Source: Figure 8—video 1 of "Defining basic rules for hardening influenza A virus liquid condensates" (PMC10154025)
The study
The authors ask how temperature, component concentration and interaction strength affect the material properties of viral inclusions, cytosolic condensates containing viral ribonucleoproteins (vRNPs) and the host protein Rab11a. One tool is nucleozin, a drug that binds the viral nucleoprotein (NP).

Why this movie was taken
It is the vehicle (DMSO) control, without nucleozin, of a coarsening assay, which follows whether neighbouring structures meet and merge. Human A549 lung cells stably expressing dominant-negative Rab11a tagged with GFP (GFP-Rab11a-DN) were infected with PR8 virus and transfected with mCherry-NP. At 12 h post-infection they received DMSO for 10 min before live imaging at 37°C. Only the red channel is shown: mCherry-NP, used as a proxy for vRNPs. The green channel and merge are separate videos. Images were taken at 1 s per frame; the printed clock runs from 00:00:00 to 00:01:59 (about 2 min). Scale bar 10 µm. The thin red square is not explained in the paper.

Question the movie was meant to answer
How is NP distributed in these cells without the drug, and does that distribution change during the recording?

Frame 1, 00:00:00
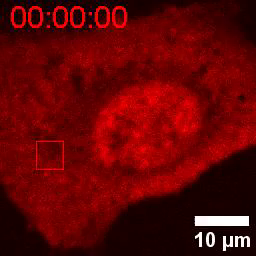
Influenza A replicates its genome in the nucleus, where NP coats each viral RNA segment to form vRNPs. After nuclear export, vRNPs normally engage active Rab11a on recycling-endosome membranes and gather near modified ER into liquid-like cytosolic inclusions, thought to be sites where the eight segments meet before packaging. Here the host cell carries dominant-negative Rab11a, which from other work cannot link vRNPs to this pathway, so they should stay dispersed. The experiment asks whether NP molecules coalesce in that setting; this DMSO cell sets the baseline against nucleozin, which crosslinks NP.

At the start, NP occupies both compartments. It is most concentrated in the nucleus, where it is mottled with darker patches, possibly nucleoli or dense chromatin that exclude it. Abundant NP also fills the cytoplasm out to the cell margins, consistent with vRNP export being under way at 12 h, although mCherry-NP not yet assembled into vRNPs, including newly made protein, would look the same. The cytoplasmic pool is diffuse and faintly grainy, without the discrete bright inclusions expected with working Rab11a. Dimmer cytoplasm around the nucleus and small dark holes are probably organelles or vacuoles displacing NP. Stronger signal along one flank may simply reflect thicker cytoplasm.

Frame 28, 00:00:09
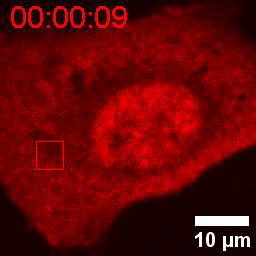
NP stays in the same two pools over these nine seconds, with the nucleus still about 1.5 times richer than the cytoplasm. One local change stands out. In the broad cytoplasm beside the dark gaps, an NP-rich patch about 2 µm across sharpens by about 2 s and holds its place to 9 s, roughly 30% above its surroundings. Lasting in one place argues against noise. It could be a loose group of vRNPs or simply NP-filled cytoplasm between organelles, and it neither rounds up nor joins a neighbour, so it is not coarsening. Elsewhere the faint grain reshuffles from moment to moment, mostly no more than image noise would.

The larger NP-poor patches in the nucleus hold their places, which fits exclusion by relatively fixed structures such as nucleoli or dense chromatin. The gaps around the nucleus and the dark hole toward the cell's flank also persist, supporting organelles or vacuoles that displace NP. A pool that looks steady need not be static: free NP or dispersed vRNPs probably diffuse too fast to be resolved here. Net nuclear export would be hard to detect over so short a time.

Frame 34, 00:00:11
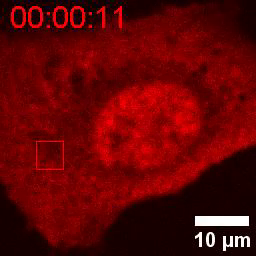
NP did not visibly redistribute over these two seconds: the nucleus stays enriched, the cytoplasmic pool stays diffuse, and no lasting inclusion forms or merges with another. A faint NP-rich speck in the tapering end of the cell is no longer distinct by 11 s, but a single weak spot that fades this way could be noise, a small cluster leaving the focal plane or a brief local crowding of NP, so it does not count as an inclusion dissolving.

The main NP-poor areas inside the nucleus and the larger gaps beside it persist, while finer mottling changes with the flicker. This again fits NP filling the space around slower nuclear structures and organelles. A gap in the cytoplasm beyond one side of the nucleus looks clearer now, probably an organelle shifting slightly or coming into focus, although the change is too small to tell from image variation.

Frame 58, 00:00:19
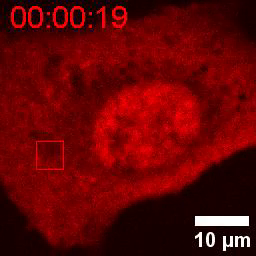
NP keeps the same distribution over these eight seconds, enriched in the nucleus and diffuse in the cytoplasm. Most faint NP-rich grains come and go, but the patch beside the dark gaps stays in place throughout, still roughly 20–25% above its surroundings. It does not grow, round up or fuse with a neighbour, so there is no evidence of coarsening.

The dim zone along one side of the nucleus also persists, and by 19 s it looks broken into several small NP-poor spots. They stand out most at the end, which partly reflects image variation, but averaged over the recording so far the zone has small NP-poor spots in these places. Some are therefore probably real bodies, such as vesicles, Golgi elements or mitochondria, displacing NP. A narrow NP-poor gap in the cytoplasm away from the nucleus remains in place too, which favours a slow-moving structure that excludes NP. The large NP-poor areas in the nucleus hold their positions, again suggesting that NP surrounds relatively fixed structures.

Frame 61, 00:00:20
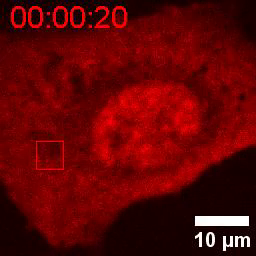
NP keeps its arrangement over this second, nucleus-rich and diffuse in the cytoplasm, and no inclusion forms or merges. The small NP-poor spots beside the nucleus no longer stand apart and read as one continuous dim band. A whole pattern of bodies is unlikely to vanish within a second, so this blending probably reflects image variation rather than organelles leaving. Averaged over the recording so far the spots keep fixed places, which favours real structures within the band.

The band itself persists, which fits a region crowded with organelles or membranes that leaves less room for NP. The dark hole near the cell's flank and the NP-poor gaps farther from the nucleus also stay put, though the narrowest gap is fainter. Inside the nucleus, the main NP-poor patches remain while their edges blur, giving no sign that NP has filled them.

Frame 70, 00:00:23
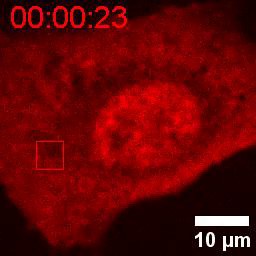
NP stays nucleus-rich and diffuse in the cytoplasm over these three seconds, and nothing rounds up or fuses. The NP-rich patch in the cytoplasm beside the dark gaps, in place since the first seconds, is a little sharper by 23 s, about 35% above its surroundings. It could be a loose NP or vRNP cluster, or simply cytoplasm squeezed between organelles. A life of more than 20 s in one spot rules out noise, but without growth or merging it is not evidence of coarsening.

The dim band beside the nucleus again looks broken into small NP-poor spots. They return to the same places, as expected for vesicles or other organelles lodged there, although image sharpness sets how clearly each one shows. The narrow NP-poor gap near one end of the nucleus looks shorter from about 22 s, perhaps because an elongated organelle shifts or tilts out of focus, though noise could do the same. The main nuclear NP-poor patches persist.

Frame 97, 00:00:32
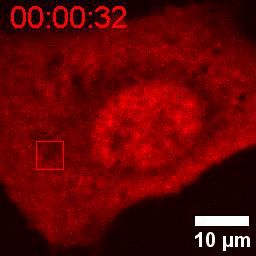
NP remains nucleus-rich and diffuse in the cytoplasm over these nine seconds, with no fusion. The patch beside the dark gaps stays clear to about 30 s, then dims at 31 s and is still slightly above its surroundings at 32 s. It neither rounds up nor joins a neighbour. A small cluster drifting out of focus, or NP-filled cytoplasm squeezed between organelles, would dim the same way, so this is not a condensate dissolving. A second, fainter NP-rich area about 3 µm across is now recognisable in the cytoplasm leading to the tapering end, about 15% above its surroundings. Its outline varies too much for its shape to mean anything yet.

Some NP-poor structures also change. A small dark spot toward the cell's outer edge, faintly present since the start, deepens around 25 s and stays deeper at 30 and 32 s. A vesicle or other organelle settling into the focal plane and displacing NP would do this. The flank hole and main nuclear NP-poor patches persist.

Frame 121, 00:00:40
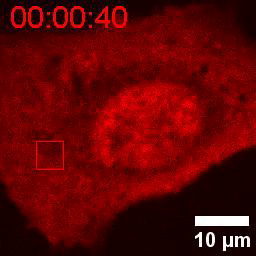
NP remains nucleus-rich and diffuse in the cytoplasm over these eight seconds, with no merging. The patch beside the dark gaps, dim at 31–32 s, brightens again in the same place from 33 s to about 37 s and is still visible at 40 s. Returning in place fits a body of NP-rich cytoplasm or a loose cluster moving slightly through focus better than a condensate dissolving and re-forming. The fainter NP-rich area toward the tapering end also stays. Nuclear NP looks more finely mottled by 40 s, but this texture varies from frame to frame, so it does not show NP condensing there.

The large gap in the cytoplasm near one end of the nucleus reads as a longer, slanted streak, from about 4.5 to 5.5 µm. An elongated organelle could be tilting, but the gap does not lengthen in the GFP-Rab11a-DN channel of the same cell. A slight fall in NP at the gap's dim end is at least as likely. The small dark spot near the outer edge is fainter by 40 s. The flank hole persists.

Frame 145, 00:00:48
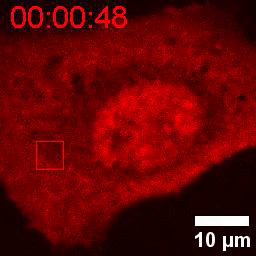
NP still shows no fusion over these eight seconds: it stays nucleus-rich and diffuse in the cytoplasm. The long-lived patch beside the dark gaps holds until about 44 s, then fades to near its surroundings by 47–48 s. It dims in place without rounding up or joining another, as expected if a loose cluster left focus or if NP-rich cytoplasm there thinned or mixed. Within the NP-rich area toward the tapering end, a ring of NP about 3 µm wide shows at 41 s, loses its outline at 42 s and is hinted at again at 44 s, while the area itself stays NP-rich. NP crowded around a vesicle or vacuole could look like this, though compression sharpens such outlines.

The large NP-poor gap near one end of the nucleus looks compact again by 48 s. As with its earlier lengthening, this may be a small change in NP around it rather than an organelle turning. The dark spot toward the outer edge is distinct in much the same place. The flank hole and main nuclear NP-poor patch persist, while the finer nuclear mottling changes without a trend.

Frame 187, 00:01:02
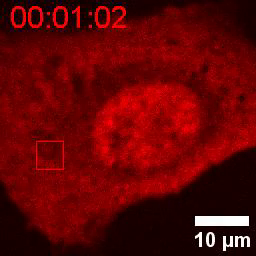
NP again shows no fusion over these fourteen seconds and stays enriched in the nucleus and diffuse in the cytoplasm. In the cytoplasm leading to the tapering end, the NP-rich area about 3 µm across persists. The bright features at 50 and 59 s both belong to it, and its ring outline shows again around 50 s. A ring returning in one place favours NP lying around a real vesicle or vacuole, though compression could exaggerate the rim. A smaller NP-rich spot farther toward that end has become recognisable, about 10% above its surroundings. Neither grows further or joins the other. The margin of the tapering end has withdrawn by about 0.3–0.4 µm since the start, a slow retraction of the cell edge.

Inside the nucleus, the main NP-poor patch and the smaller one toward the opposite side both keep their place and depth. The smaller one looks faint in some single images, but that is noise, so it is probably a real structure such as a nucleolus or dense chromatin. The gap beside the nucleus, flank hole and outer-edge spot remain, so slow NP-excluding structures sit within an otherwise steady NP pool.

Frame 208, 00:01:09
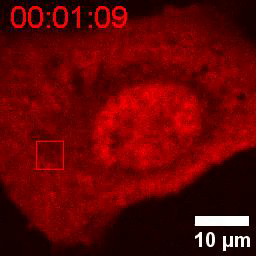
NP holds its nucleus-rich, cytoplasm-diffuse arrangement over these seven seconds, and nothing fuses. The NP-rich area toward the tapering end persists. A short NP-rich streak among the dark gaps in the broad cytoplasm at 62 s has no clear outline by 69 s. It fades rather than rounding up, so it was probably NP-filled cytoplasm between organelles. Near the end of the nucleus facing the flank hole, the cytoplasm beside two small NP-poor spots becomes slightly richer in NP from about 65 s, a broad change of several percent that does not form an inclusion.

Those two NP-poor spots stay close together just outside the nuclear edge. They blur into a slanted streak around 65 s, separate by 68 s and look joined at 69 s, while their average positions and depths do not change. This argues against organelle fusion and suggests neighbouring vesicles, or parts of one tubular organelle, resolved better in some images than others. A narrow NP-poor streak beside the larger gap on the other side of the nucleus becomes clearer from about 66 s, though this may be noise.

In the nucleus, the main NP-poor patch and the smaller one opposite both persist.

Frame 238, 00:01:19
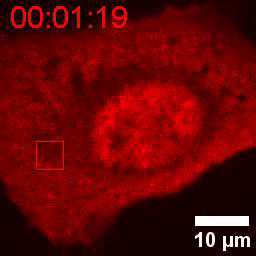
NP stays nucleus-rich and diffuse in the cytoplasm over these ten seconds, and no grain fuses with another. The NP-rich area toward the tapering end and the mildly NP-rich cytoplasm near the end of the nucleus facing the flank hole both persist without rounding up.

In the cytoplasm on the far side of the dim perinuclear band, toward the outer edge, an NP-poor spot looks compact through 75 s, weakens at 77 s and is distinct again at 79 s. It has occupied this place since the start, and the dip lasts about a second, so it is a lasting body seen through noise rather than a new arrival. A vesicle, endosome or lipid droplet would fit. A nearby spot toward the outer edge is also visible at 79 s. Both are holes in the NP pool, so neither is a viral inclusion.

The narrow streak beside the larger gap is less distinct by 79 s. The main nuclear NP-poor patch looks broader at 79 s, but its average depth is unchanged, so there is no sign of NP moving out of it.

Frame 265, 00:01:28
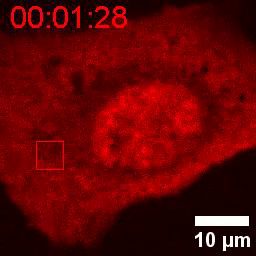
NP stays nucleus-rich and diffuse in the cytoplasm over these nine seconds, and nothing fuses.

What excludes NP changes slowly. At the outer side of the dim perinuclear band, near the end of the nucleus closer to the flank hole, a small NP-poor spot that has been faintly present since the start becomes deeper from about 84 s. The cytoplasm between it and the nucleus end stays mildly NP-rich, so the spot now looks partly rimmed by NP. A vesicle or other organelle moving further into the focal plane would displace NP this way. On the other side of the nucleus, the larger gap gains a firmer outline from about 85 s and a neighbouring gap is darker by 88 s, probably also from organelles shifting through focus. The rounder spot toward the outer edge noted at 79 s has faded, consistent with a body leaving focus.

The main nuclear NP-poor patch looks narrower again, so its earlier broadening was not a lasting loss of NP.

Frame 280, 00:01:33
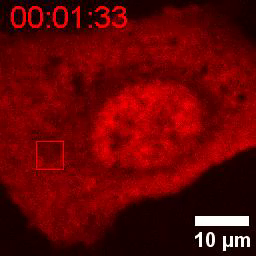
NP stays nucleus-rich and diffuse in the cytoplasm over these five seconds, with no fusion. The main change is in the NP-rich area leading to the tapering end. From about 89 s it narrows to a more compact spot, roughly 20% above its surroundings at 93 s. It could be a small NP or vRNP cluster coming into focus, or NP-filled cytoplasm between organelles. It is far too faint to call an inclusion.

Inside the nucleus, a small NP-poor spot beside the main patch looks clear around 90 s, fainter at 91 and 92 s and clear again at 93 s. The differences are within noise and the spot keeps its place, so it is probably a small real structure that excludes NP, such as dense chromatin or a nuclear body. The main patch persists.

The NP-poor spot outside the dim perinuclear band keeps the depth it gained a few seconds earlier, although its outline looks softer at 93 s, and the cytoplasm beside it stays mildly NP-rich. A body lodged in the focal plane explains both. The flank hole remains.

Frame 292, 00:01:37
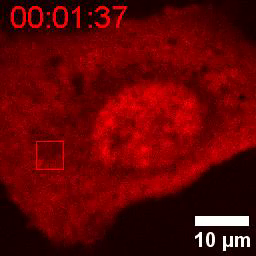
NP stays nucleus-rich and diffuse in the cytoplasm over these four seconds, and nothing fuses. The compact NP-rich spot in the cytoplasm leading to the tapering end holds its place, still 15–20% above its surroundings, without growing.

Organelles probably account for the other features around the nucleus. Near its end facing the flank hole, an NP-poor streak at 93 s reads as a compact spot with a fainter neighbour by 97 s. This resembles the reversible joining and separation seen around 65–69 s, so neighbouring vesicles or a bent tubule remain more likely than fission. Small dark spots stand out again within the dim perinuclear band from about 96 s, in the fixed pattern the band has kept since the start, which supports lodged organelles or membranes. Toward the outer edge, the lasting NP-poor spot is still in place.

In the nucleus, the small spot beside the main patch looks weaker at 97 s, a change no larger than noise, and the main patch persists.

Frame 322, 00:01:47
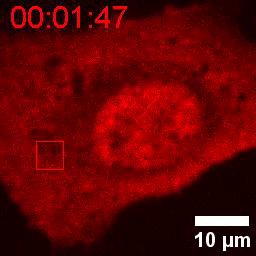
NP stays nucleus-rich and diffuse in the cytoplasm over these ten seconds, and nothing fuses. Two faint NP-rich spots change. The compact one leading to the tapering end fades to near its surroundings around 101 s and begins to return in the same place by 107 s. Beside the large gap in the broad cytoplasm, a new NP-rich spot brightens from about 100 s and by 107 s is roughly 30% brighter than that place was at 97 s. It lies among small NP-poor spots, so NP filling cytoplasm between organelles is as likely as a small cluster.

Those NP-poor spots, between the larger gaps and the cell interior, become clearer over several seconds, which favours vesicles or other organelles over noise. In the same cell's GFP-Rab11a-DN channel, two bright bodies flank the new NP-rich spot, and NP is not raised on them. The spot toward the outer edge stays in place.

In the nucleus, an NP-rich patch looks blended by 107 s, but its contrast holds, so nothing dissolves. The main NP-poor patch and the smaller one opposite both persist, as expected for fixed structures.

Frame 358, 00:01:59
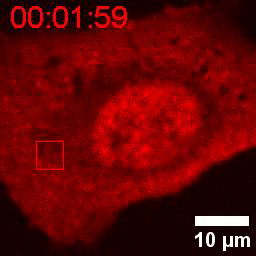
NP ends the recording as it began, nucleus-rich and diffuse in the cytoplasm. Over these last twelve seconds nothing fuses, but one faint spot is more definite. The NP-rich spot leading to the tapering end becomes compact, about 1.5 µm across, and stays 20–30% above its surroundings from about 108 s to the end. The one beside the large gap also remains, dimming slightly by 119 s. They could be small vRNP clusters or NP-filled cytoplasm between organelles. Both are much weaker than a typical inclusion.

The small NP-poor spots in the broad cytoplasm, the spot toward the outer edge and the flank hole persist, as bodies that displace NP would. Both nuclear NP-poor patches remain. The cell edge has moved slowly: the tapering end has withdrawn by 0.5–0.9 µm since the start, and the margin along the flank has advanced by about 0.3 µm.

Across two minutes, this DMSO-treated cell shows no coarsening by merging. That fits vRNPs staying dispersed without working Rab11a, although unassembled mCherry-NP could contribute and clusters below the resolution limit could form unseen. It provides the baseline for judging whether nucleozin makes NP coalesce, but one short recording cannot exclude slower change.

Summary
Influenza NP coats viral RNA in the nucleus to form vRNPs. After export, vRNPs normally use active Rab11a on recycling-endosome membranes to gather into liquid-like inclusions. In other work, dominant-negative Rab11a left vRNPs or NP diffuse in the cytoplasm [PMC3120830, PMC6456594].

In this DMSO-treated cell, NP was about 1.5 times richer in the nucleus than in the cytoplasm at 0 s and at 119 s, with no bleaching or drift to hide a change. Faint NP-rich patches lasted tens of seconds: one about 2 µm across beside the dark gaps (about 2–44 s), a broader area leading to the tapering end (about 20–95 s) that later held a compact spot, and one beside the large gap (from about 100 s). They stayed in place, 10–35% above their surroundings, and none merged. Holes in the NP pool were steadier: the hole near the flank, the gaps, the spots in the dim perinuclear band and two nuclear patches lasted throughout, some changing in depth. The tapering end slowly withdrew by 0.5–0.9 µm.

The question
Without nucleozin, NP forms a nucleus-rich pool plus a diffuse cytoplasmic pool with no discrete bright inclusions, and this overall distribution does not change in two minutes. The number of cytoplasmic NP spots stays low and shows no trend. The matched nucleozin movie, another cell, shows dozens of bright NP spots from its first image by the same criterion.

For this cell and timescale, the movie answers clearly at the resolution available. It answers only partly for vRNPs: mCherry-NP also reports unassembled protein, and clusters below the resolution limit would be missed. Attributing coalescence to nucleozin needs more cells.

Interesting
1. NP is scarce in a band beside the nucleus throughout. The same cell's GFP-Rab11a-DN channel is brightest there, so the band is not simply thin cytoplasm. The mutant mainly marks the trans-Golgi network in other work [PMC6456594], and its bright bodies here do not concentrate NP. Crowded membranes probably leave less room for NP. Fairly sure. Co-image Golgi and ER markers with a free cytosolic protein.

2. The hole near the flank, about 1.3 µm wide, barely moves for two minutes and is also dark in the GFP channel, with no obvious bright rim. A lipid droplet or vacuole would fit; an endosome carrying the mutant is less likely. Sure that it is a real body, unsure which. Test with lipid-droplet and endosome dyes.

3. The faint NP-rich patches last too long to be noise. One grew compact, about 1.5 µm across, in the last 12 s. Loose vRNP clusters or NP-filled cytoplasm between organelles could explain them. Unsure. Compare a free cytosolic protein in the same cell, and viral RNA by FISH after fixation.

4. The nucleus keeps a main NP-poor patch and a smaller one opposite, both constant. They could be nucleoli or dense chromatin; in other cells NP passed through nucleoli at 5–7 h and was mainly cytoplasmic by 9 h [PMC8725578]. Confident that both are real. Co-image fibrillarin and DNA.

